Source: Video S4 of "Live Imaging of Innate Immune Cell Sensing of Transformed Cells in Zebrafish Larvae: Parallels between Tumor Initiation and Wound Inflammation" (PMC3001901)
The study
The authors film innate immune cells in the skin of living, anaesthetised zebrafish larvae, and compare how they behave near oncogene-expressing cells and near wounds.

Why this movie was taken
It is the wound part of that comparison. The flank skin of Tg(kita:GalTA4, UAS:eGFP, LysC:DsRed) larvae, with no oncogene, was wounded with a laser. Red is LysC:DsRed, which labels lysozyme C-positive leukocytes (largely neutrophils). The line also has eGFP in mucus-secreting skin cells, but no green is evident in the frames supplied. Three panels side by side: A, early stage, 0.5 h post-wounding (hpw); B, medium stage, 5 hpw; C, late stage, 9 hpw. It is not stated whether they show the same larva. The yellow-orange outline presumably marks the wound. Larvae are 4 or 5 days old (the text gives both). Confocal imaging; each panel's clock starts at zero and runs about 80 min, about 90 s per frame judging from the clock. Scale bar 48 µm.

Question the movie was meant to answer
How do the number, position and movement of leukocytes around a skin wound compare at three times after wounding?

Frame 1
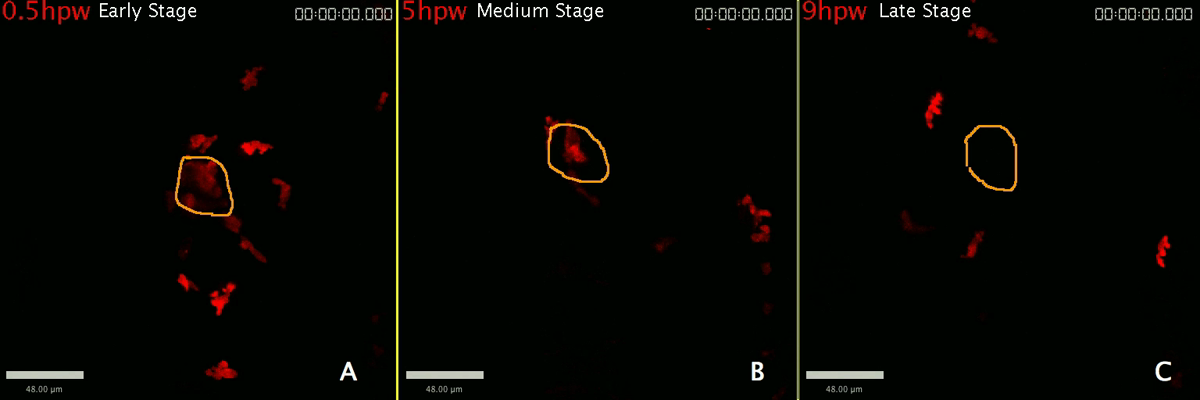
The flank skin of a zebrafish larva is a thin epidermis that neutrophils and macrophages can crawl through and beneath. In larval fins, wounded epithelium makes hydrogen peroxide through Duox, and together with other damage signals and chemokines this draws neutrophils in within minutes. They engulf debris and microbes, and as inflammation resolves they crawl away or die and are cleared. LysC:DsRed reports mostly neutrophils, plus some macrophages, so this movie can test how recruitment, time at the wound and dispersal change over about nine hours, without any oncogene signal.

At 0.5 hpw the response is already under way: about a dozen leukocytes lie in or within roughly 100 µm of the wound, several of them elongated or lobed as crawling cells are. The dim, diffuse DsRed inside the outline is probably overlapping or deeper leukocytes, though labelled debris or autofluorescence of burned tissue could contribute. At 5 hpw only a small group occupies the wound and its edge, with another cluster well over 100 µm away. At 9 hpw the wound holds no visible labelled cell, and a few remain scattered around it.

This fits recruitment followed by resolution, but a still cannot show direction of travel, and the panels may come from different larvae.

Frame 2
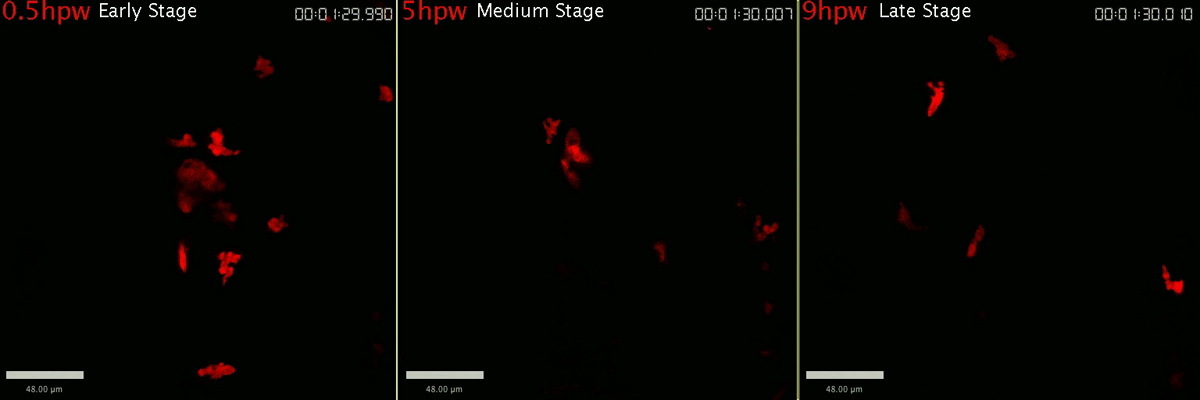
At 0.5 hpw the leukocytes are crawling fast, and several are converging on the wound. Two bright cells below it each advance about 15–20 µm toward it in 90 s, and one beside its upper margin closes in by about 20 µm if I have matched it correctly. That is 10–15 µm/min, in the range of neutrophil amoeboid migration, where actin pushes out the front and myosin retracts the rear. Their outlines change completely between frames, from lobed to spindle-shaped. Attraction is not uniform: a cell further above moves slightly away, and the lowest one mostly reshapes in place. The dim signal in the wound persists, so its source is not leaving at that pace.

At 5 hpw the wound cells reshape but stay, probably held by contact or local signals. At 9 hpw some cells barely move while a distant one travels nearly 20 µm further away, so late leukocytes can still migrate. One interval cannot separate directed departure from wandering.

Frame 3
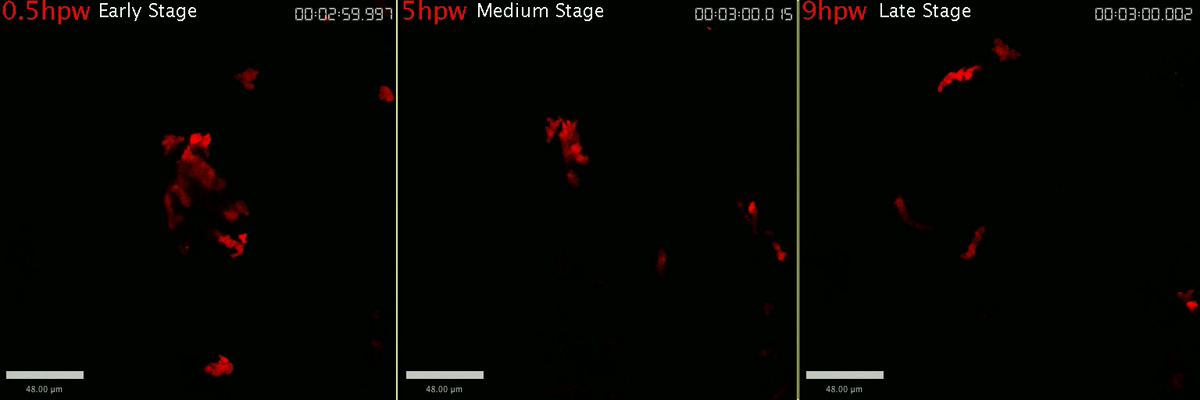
The 0.5 hpw wound is still gathering leukocytes. The bright cell at its upper margin shifts inward and now touches or overlaps the wound signal, while the lobed cell below advances another 12 µm or so. The cell above that had drifted away now comes about 13 µm closer, so its earlier detour looks like a brief turn within a biased walk rather than a failure to respond. The spindle-shaped cell below and the rounded one beside the wound are no longer where they were. They probably crawled in, since a long curved cell and a brighter lobed one now lie at the nearby edges, though a change of depth could also hide them. The dim wound signal now contains distinct, reshaping bodies, favouring living leukocytes over inert debris for at least part of it.

At 5 hpw the wound cells draw together without leaving, while members of the distant cluster separate. At 9 hpw two bright cells move roughly 15–20 µm and others mainly stretch: motility persists without convergence.

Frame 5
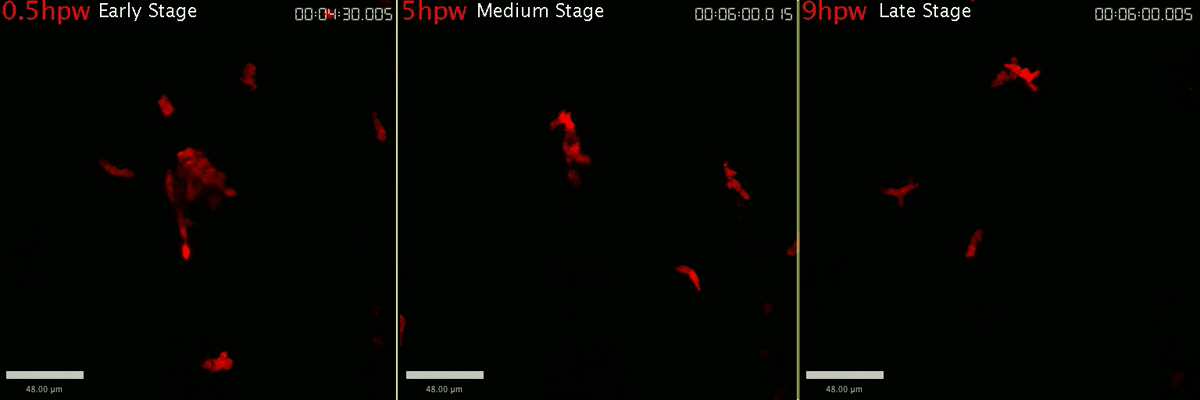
At 0.5 hpw the wound now exchanges leukocytes in both directions, so "still gathering" was too simple. Two cells peel off its upper and left margins and end about 20 µm or more outward, while the bright lobed cell slides along the lower edge. A bright tip there now connects to the wound by a strand over 30 µm long, probably one stretched cell or two in file. The core stays compact and filled, so leaving cells do not empty it. In zebrafish fins, neutrophils commonly make such reverse or repeated excursions. These could equally be brief searching detours. This panel's clock repeats a time although the cells moved, so I give no speeds.

At 5 hpw the wound group holds, whereas one distant cell approaches by about 20 µm and another recedes similarly. At 9 hpw a bright leukocyte travels nearly 40 µm in 3 min, overlapping and apparently passing a dimmer one. A second cell extends three arms, a third stays put, and the cell at the far edge leaves view. Late motility is intact but lacks a shared target.

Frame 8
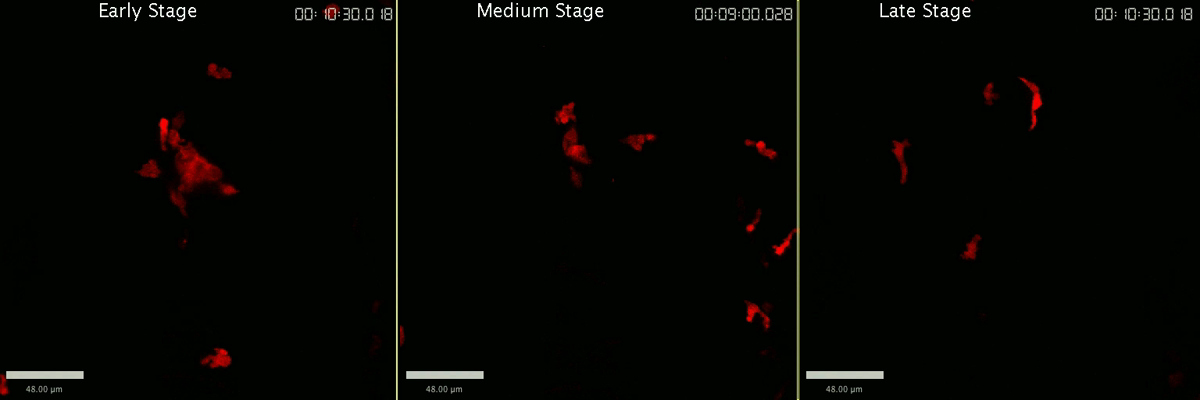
At 0.5 hpw the leukocytes that left the wound come back, so last frame's outward trips now look like searching excursions rather than departure. The upper cell rejoins the margin within one interval. The left one, if matched correctly, goes nearly 30 µm further out, reverses, and recovers over 50 µm to reach the edge. The strand below also shortens into the wound, leaving a tiny labelled fleck, perhaps a shed fragment. Cells could turn back like this if they re-sensed a wound gradient, but no signal is imaged here. Response still varies: one cell skirts above the wound and the lowest stays put.

At 5 hpw, a leukocyte detaches from the wound group and ends almost 40 µm away, so that group is not simply held. Three labelled bodies stay behind. Among the distant cells, one recedes steadily by nearly 50 µm while others enter from the edge, which is traffic in both directions.

At 9 hpw the bright and dim cells separate, then mainly reshape or creep.

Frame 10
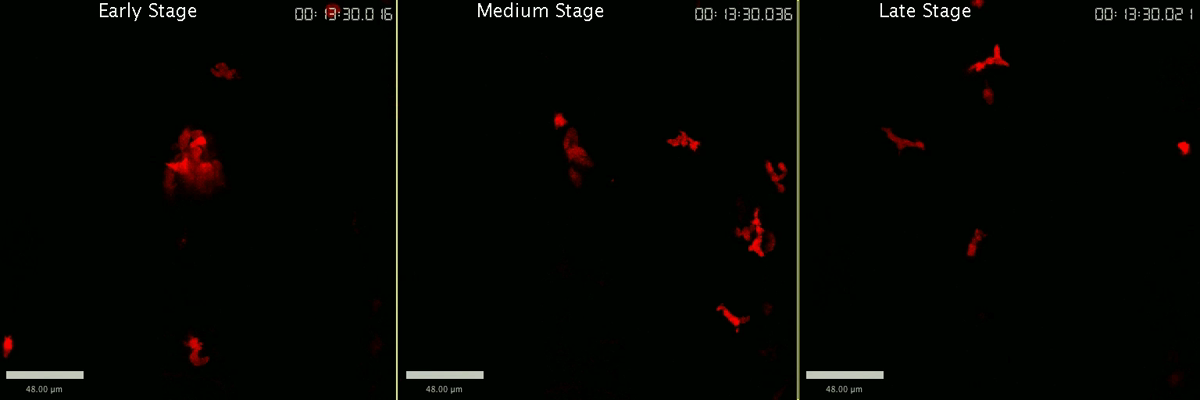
At 0.5 hpw the wound draws its surrounding leukocytes into one compact cluster, supporting the view that the earlier exits were searching excursions. The cells at the left and upper margins elongate, join the mass and lose separate outlines. One at the lower edge briefly detaches and rounds, then is no longer distinct, so it either rejoined or changed depth. Two bright bodies remain in the cluster, so crowding rather than loss probably explains the merging. Neutrophils can reinforce such clusters through signals like LTB4 (PMC7372224), though none is imaged here. The cell above still does not commit, whereas the lowest cell, motionless until now, begins to creep, shifting about 15–20 µm mostly sideways.

At 5 hpw, the detached leukocyte moves nearly 30 µm further away over 3 min (about 9 µm/min), so its departure is persistent rather than a brief detour. The remaining wound cells hold. Far off, two bright cells meet beside a dimmer one, suggesting local contacts unrelated to the wound.

At 9 hpw one bright cell travels nearly 40 µm to a nearly motionless dim neighbour, and a rounded cell enters at the far edge. Motility varies, without convergence.

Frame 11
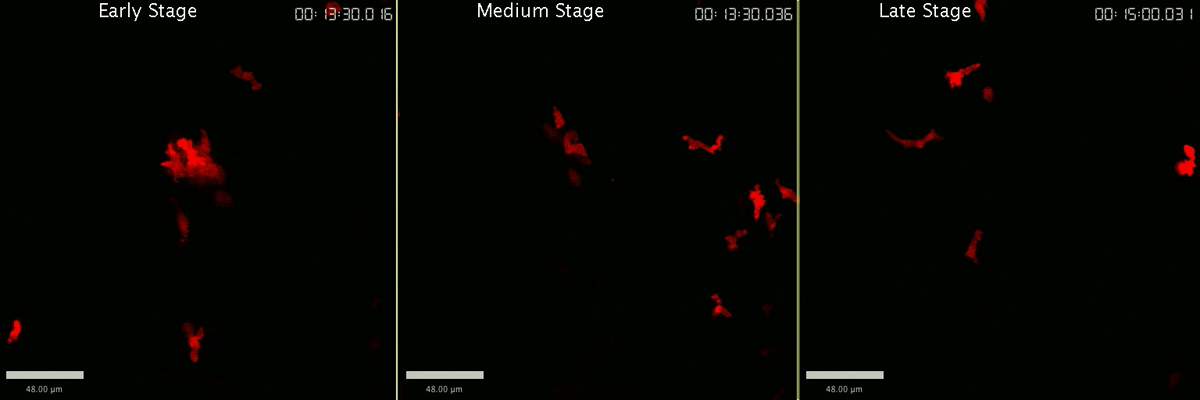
At 0.5 hpw the wound cluster stays dynamic rather than closing up. A stretched leukocyte now lies separate, roughly 40 µm below the cluster's centre, and a dimmer one shows at its lower right edge, so last note's merging was temporary. The lower cell reaches where the labelled fleck lay and may have covered or picked it up. Bright cells in the core push out several short, pointed protrusions, probably actin-driven probing. The upper cell slides about 14 µm sideways, still uncommitted. The clocks here and at 5 hpw repeat, so I give no speeds for either.

At 5 hpw the wound group reshapes but holds, while the departed leukocyte stretches and shifts about 12 µm further away. Far off, the bright cell pulls about 20 µm from its dimmer neighbours, so that contact was brief.

At 9 hpw a branched cell gathers its body along one arm, moving about 20 µm in 90 s and trailing a thin tail, while its dim neighbour stays put. Neutrophil-like speed persists without convergence.

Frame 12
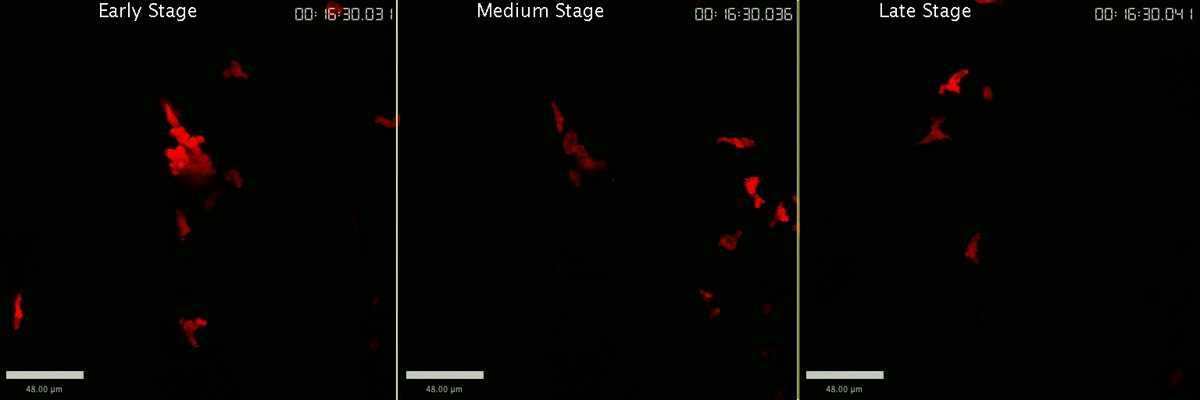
At 0.5 hpw the wound cluster loosens again along its upper edge, where a spindle-shaped leukocyte now reaches 20 µm or more beyond the core's previous edge. Behind it, several bright, rounded bodies separate from the dim core, supporting the earlier reading that crowding had hidden individual cells. Whether the spindle is leaving, searching or arriving is unclear, but continued contact with the cluster favours a brief probe. The lowest cell, which sat still for about the first ten minutes and then crept sideways, shifts about 8 µm toward the wound, so its response looks delayed rather than absent. Another leukocyte enters at the far edge, while the stretched cell below the cluster holds.

At 5 hpw the wound group stays, but the departed leukocyte moves about 20 µm further, reinforcing persistent dispersal.

At 9 hpw the long, curved cell gathers its body toward one end, moving about 14 µm in 90 s, probably by rear contraction. The bright far-edge cell is no longer visible; the rest mainly reshape, without convergence.

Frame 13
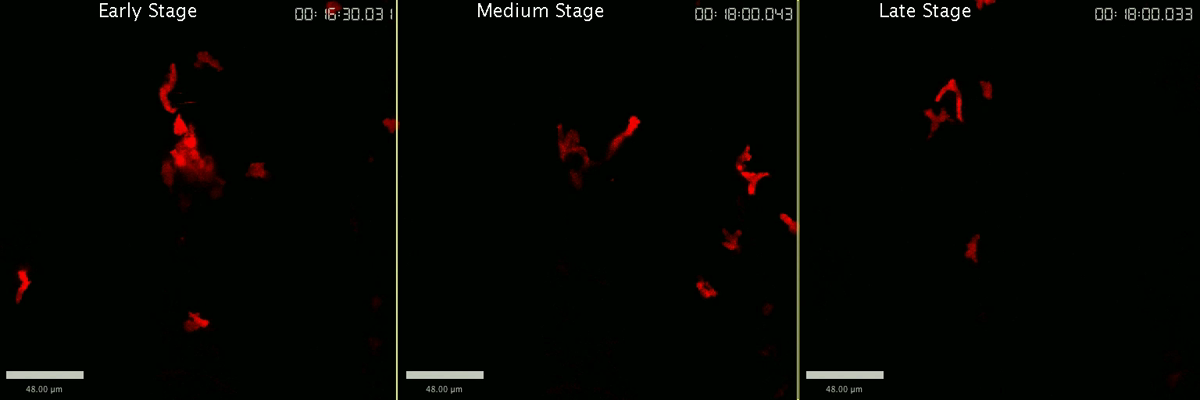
At 0.5 hpw the wound is again releasing a leukocyte. The spindle-shaped cell stretches into a curved, worm-like form about 18 µm further out, with a gap behind it, so last note's "brief probe" now looks more like a full exit, though a return remains possible. The dim cell beside the wound and the uncommitted upper one also shift outward, whereas the far-left one moves closer. The stretched cell below is gone, probably into the cluster or another depth, and the labelled fleck is visible again, so it was probably not engulfed. This clock stalls, so I give no speeds.

At 5 hpw, a bright leukocyte now extends outward beside the wound, its dim tail pointing back to the group. It probably crawled out and brightened by changing depth; arrival from another plane is possible. A remaining cell arches around a round, unlabelled gap. The earlier emigrant probably turned and now touches a bright neighbour, so its outward run has paused.

At 9 hpw two cells draw together while the others hold.

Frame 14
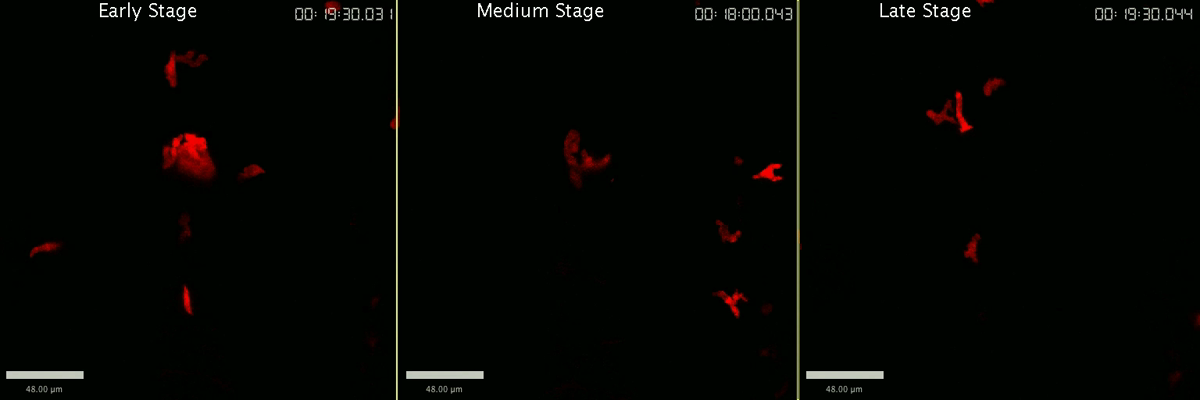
At 0.5 hpw the wound recruits and loses leukocytes at the same time. The departing worm-like cell shortens and ends about 10 µm further out, meeting the uncommitted upper cell, so its exit now looks sustained. Meanwhile the far-left cell closes in by nearly 30 µm. The lowest one turns into a spindle pointing at the wound and advances about 14 µm, strengthening the case for a delayed response. A dim elongated cell appears between it and the cluster, whose bright cells crowd into a compact upper rim. Opposite choices by nearby cells suggest that each cell's sensitivity or history matters, not just the local gradient.

At 5 hpw the bright outward cell is gone and a dimmer arm extends from the wound group, so it probably fell back or changed depth. Its departure was not secure. Far off, the touching pair breaks up, leaving a small dim remnant. This clock stalls.

At 9 hpw the arched cell gathers its body into one arm, moving roughly 13 µm in 90 s. Others hold or creep, without convergence.

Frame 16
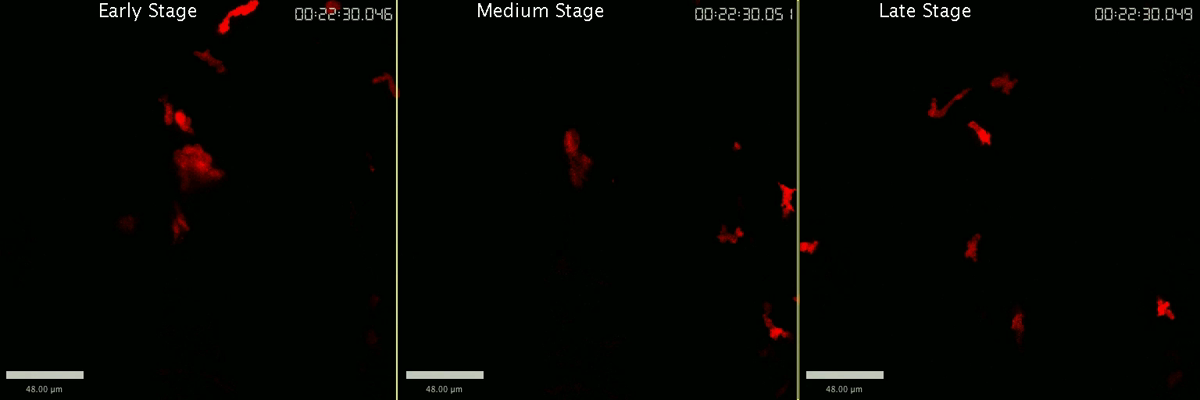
At 0.5 hpw the wound recalls a leukocyte that seemed to have left. The worm-like cell reverses and comes back roughly 25 µm over two intervals, so my "sustained exit" was too strong. A bright, rounded cell now sits beside it, probably from the cluster, whose bright upper rim has gone; a shift in depth could also dim the rim. The lowest cell bends, then stretches forward, gaining about 45 µm if I match it correctly. That is about 15 µm/min, clear support for a delayed response. The far-left cell also closes in but dims, probably changing depth, and a bright leukocyte enters from outside. The upper cell still does not commit. Recruitment thus continues alongside repeated searching.

At 5 hpw the wound group retracts its arm and compacts, so that extension was a probe. Two distant bright cells move about 20 and 30 µm further off.

At 9 hpw a leukocyte enters the wound for the first time in this panel: the bright cell that had been arched beside its neighbour moves nearly 20 µm, and its leading end crosses the upper edge of the outlined area, where it slows. It could be answering a residual cue or simply wandering in, since the new cells appearing around the periphery do not converge.

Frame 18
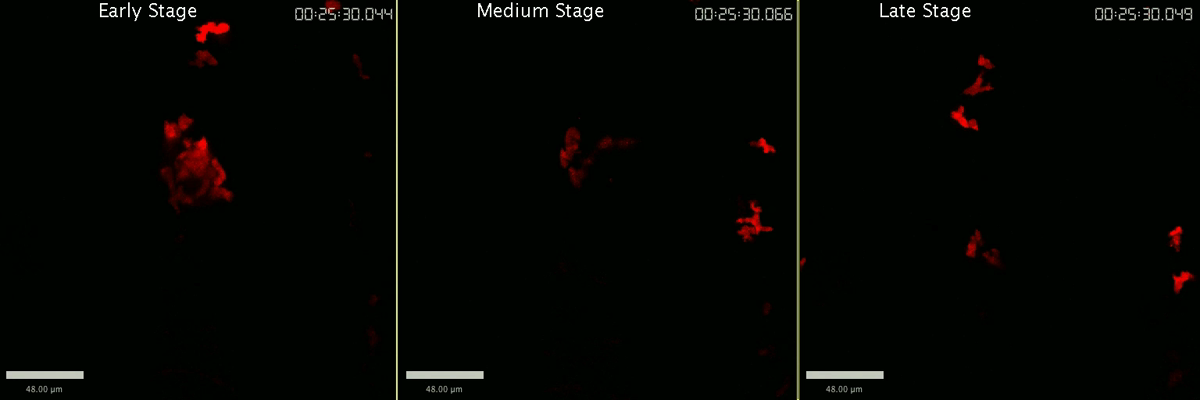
At 0.5 hpw the wound recaptures its searching leukocytes and takes in late arrivals. The worm-like cell and its bright neighbour, if matched correctly, now rest against the upper margin, completing the return. The lowest cell is no longer separate, and the far-left one brightens, points a thin tail toward the cluster, then also merges, so its earlier dimming was probably a depth change. The cluster widens, with elongated bodies curving around a darker centre, perhaps cells crowding around debris or damaged tissue, though none is labelled. The newcomer bunches beside the uncommitted upper cell.

At 5 hpw the wound group loosens and a dim, elongated leukocyte reaches about 35 µm outward, renewed probing or a second departure. A distant bright cell moves over 20 µm to a dimmer neighbour, while another leaves view.

At 9 hpw the leukocyte that had entered the wound's upper edge backs out by about 14 µm within 3 min, so the visit is brief and the wound does not hold it. It joins two other upper cells that are drawing closer. A lower cell, if matched correctly, travels over 40 µm in 3 min to a near-stationary one. These meetings could reflect local signals or chance; the wound is not visibly regathering cells.

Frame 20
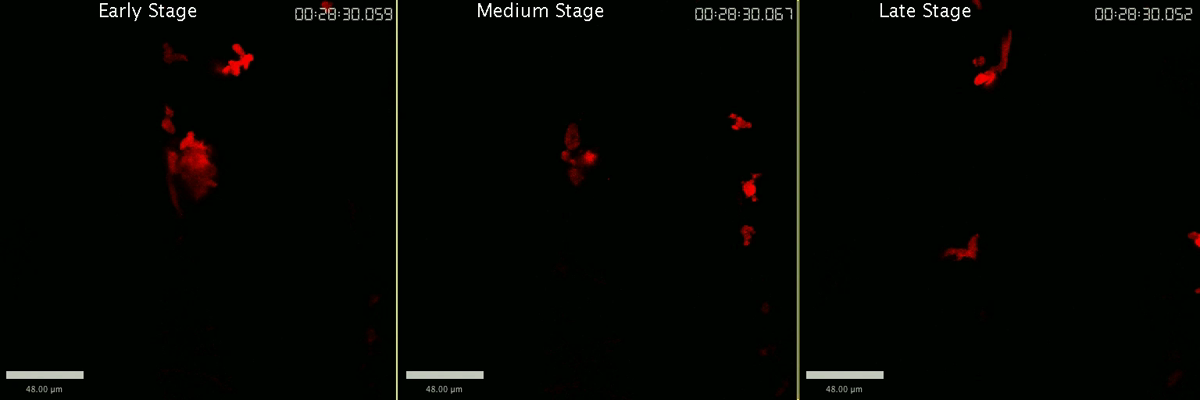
At 0.5 hpw the wound cluster contracts into a denser core, then two small leukocyte bodies reappear above it, so the recapture was again temporary. DsRed now fills the former dark centre, which weakens my suggestion that cells were crowding around debris: the gap was probably just space between moving cells. One cell along the cluster's side trails a thin, tail-like process, probably a stretched rear. The bright newcomer ends roughly 15 µm nearer the wound, while the uncommitted cell moves about 17 µm sideways, so their encounter did not give them a shared course.

At 5 hpw the outward leukocyte stretches further, then disappears as a bright, rounded body appears against the wound group. It probably snapped back within 90 s, favouring probing over departure. Far off, the bright cell pulls away from its dimmer neighbour, and another moves about 12 µm closer to the wound.

At 9 hpw a bright cell travels about 25 µm in 90 s (roughly 16 µm/min) into the upper group, whose members then begin to separate. The lower pair overlaps, and two far-edge cells move out of view. Contact does not hold these cells together.

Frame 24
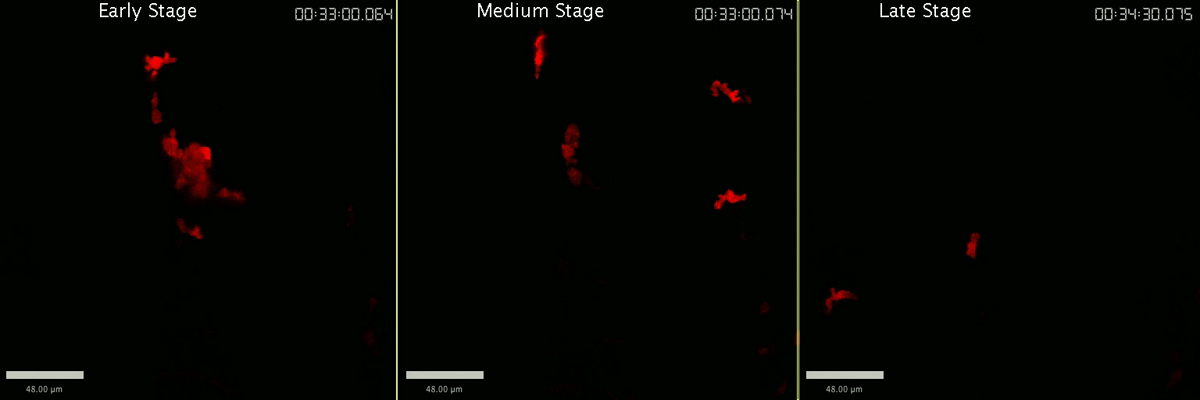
At 0.5 hpw the wound finally draws in the leukocyte above it that had stayed uncommitted. If matched correctly, this cell covers about 35 µm and stops just short of the cluster, while the bright newcomer crosses roughly 50 µm sideways into its old place without approaching. "Uncommitted" thus meant delayed for at least one cell, perhaps one re-sensing the wound. The cluster still exchanges members: a small upper cell hooks outward and apparently rejoins, the tailed cell detaches and lingers below, and another stretches from the lower side.

At 5 hpw a leukocyte emerges from the wound group, brightens and ends about 50 µm beyond it, leaving two dim bodies. This tempers my preference for probing over departure: retractions and real exits both occur. The brightening probably reflects a depth change.

At 9 hpw the upper group leaves view, and one of the lower pair appears to travel over 70 µm in 6 min (about 12 µm/min) while its partner stays. Dispersal here reflects vigorous migration without detectable retention, though two cells cannot establish a directional bias.

